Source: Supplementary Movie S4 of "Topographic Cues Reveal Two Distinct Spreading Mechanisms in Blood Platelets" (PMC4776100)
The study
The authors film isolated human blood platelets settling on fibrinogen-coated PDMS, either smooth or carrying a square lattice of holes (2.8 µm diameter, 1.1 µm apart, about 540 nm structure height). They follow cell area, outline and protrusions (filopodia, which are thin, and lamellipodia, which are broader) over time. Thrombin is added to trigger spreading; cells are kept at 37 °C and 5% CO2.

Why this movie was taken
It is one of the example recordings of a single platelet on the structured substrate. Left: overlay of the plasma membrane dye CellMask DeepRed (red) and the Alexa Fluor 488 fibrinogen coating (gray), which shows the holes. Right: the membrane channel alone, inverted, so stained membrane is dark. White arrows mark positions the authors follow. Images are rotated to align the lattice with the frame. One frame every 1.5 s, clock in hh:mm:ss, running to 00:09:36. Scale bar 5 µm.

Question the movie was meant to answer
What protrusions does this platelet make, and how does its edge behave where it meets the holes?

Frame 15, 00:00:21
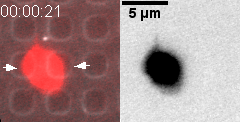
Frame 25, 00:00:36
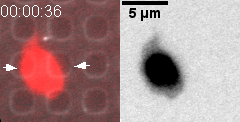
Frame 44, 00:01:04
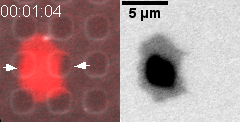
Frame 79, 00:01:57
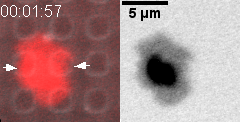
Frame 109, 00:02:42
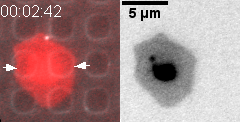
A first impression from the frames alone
Two arms flank a hole first, the edge between them curves inward, then sheet fills across and stays. From about 0:55 two points grow on either side of the central hole while the margin between them lags, up to about 0.75 µm deep near 1:13. Sheet covers most of the gap by 1:57 and passes the far rim by about 2:40, then holds to the end. The order suggests ridge-guided protrusions act as scaffolds for a later lamellipodium. The upper arm's tip later angles across a corner of the hole, so guidance is loose.

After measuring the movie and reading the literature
Platelet points lead, then sheet covers the hole
On one side of one spreading platelet, two short points grow out beside a small pit, the edge between them stays back for about half a minute, and a membrane sheet then covers the pit and stays; the source paper already shows this cell and sketches this order, and one platelet on a smooth surface does something similar.

What is not shown comes first. That ridges place the arms, or that arms act as scaffolds for the sheet, is untested: only membrane is stained, and a comparison of tip positions with shifted lattices gave no support (0.40 observed vs 0.42 in holes here, 4 tracks; 0.56 vs 0.44 in S3, 11 tracks). That test is weak, so it does not exclude guidance either.

What is seen is one flank over one hole in one platelet. From about 1:00 an upper and a lower point extend while the margin between them stays over the middle of the hole. The notch reaches 0.79 µm at 1:12-1:18, against an edge noise near 0.02 µm. After correcting a lattice drift of up to 7 px, the hole is 57% covered at 1:12, 87% at 1:57 and crossed on average at about 2:12; from 3:00 the edge sits about 0.6-0.7 µm beyond the far rim to the end. Arm rows lead mid-gap by about 40 s, and the last crossing sweeps down from the upper arm. Two measurements limit this. The round body lay over the hole at the start and drew back, so part of the lag is body edge. And in the same cell a lower-left notch opens at about 360 s and remains over 0.5 µm deep at 460 s, so filling and holding is not its rule.

Early points with a lagging edge occur in 3 of 3 other movies. Lasting closure is clear in 1 of 3, and that one, S2, is on smooth substrate (Figure 1a): a 0.69 µm notch at 84 s, visibly closed by 1:45. Its notch lies between a lobe and the body, so the match is loose. Figure S3c also describes early unevenness that smooths out without holes. The order therefore does not seem to need a hole; this is inference from one smooth movie and one published plot.

The source paper already has it. Figure 5b is this cell, with the points and indentation visible; the text says its sheets finally cover the arrowed holes; Figure 6a draws filopodia between holes followed by a sheet between them. Platelets spreading along filopodia across gaps below 5 µm are known (PMC3197646), as are fibroblast sheets advancing along attached filopodia (PMC4167701). What is left is a nuance: the authors' example of sheet-led spreading starts with brief arms on one flank, which their 'very few filopodia' allows.

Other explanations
1. Ridges place the arms and the hole delays the margin (about 35% as a contributing cause; it can hold together with the best explanation). For: both arms begin at hole rims (upper tip y 52-53 on the central hole's upper rim; lower at the upper corner of the hole below); in S3 two long-lived tips of 145-149 detections were never scored inside a hole. Against: here the tips are at rims or corners, not mid-ridge; in-hole fraction 0.40 observed vs 0.42 shifted (p = 0.40, 4 tracks), and in S3 0.56 vs 0.44 (p = 0.62, 11 tracks), the latter in the wrong direction. Smoothing pulls tips inward and the test had no positive control, so it is lack of support, not refutation.
2. The concave edge is only the rounded body drawing back between two growing lobes (about 15% as the whole account). For: the edge recedes from 72 to 61 px in the first 48 s. Against: the notch deepens after 0:54 while the dark body edge hardly moves (54.1 to 52.6 px), and a paler sheet fills the gap.
3. Drift, refocus or threshold artefact (under 3%): drift-corrected coverage and three thresholds agree.
4. Arms as causal scaffolds: cannot be tested with a membrane dye.

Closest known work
Nearest: PMC4776100 (opened; source): same cell, same order in Figures 5 and 6a; left over is only that the lamellipodial exemplar starts arms-first on one flank, with depth and times. PMC3197646 (opened, passages): platelets span gaps up to 4-5 µm between stamped protein and spread along filopodia; differs in that the gaps lack stamped protein rather than being coated holes. PMC7281675 (opened, passages): transient filopodia, then lamellipodial spreading in platelets, partial on fibrinogen and restored by thrombin or manganese; no holes in the passages read. PMC4167701 (opened, passages): in fibroblasts the lamellipodium advances along an attached filopodium; other cell type, flat substrate. Not opened: PMC2639383.

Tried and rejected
Phase correlation on a region with the fixed arrows gave -0.5 px drift and was wrong; profiles without arrows gave 3-7 px. First hull script failed on greyscale frames, rerun in a check. Shifted-lattice tip test gave no support for ridges and lacks a positive control. Notch depth before 0:54 not used because the chord includes the body edge. Not run for lack of calls: a paired-arm score in S1 and S3 by hole.

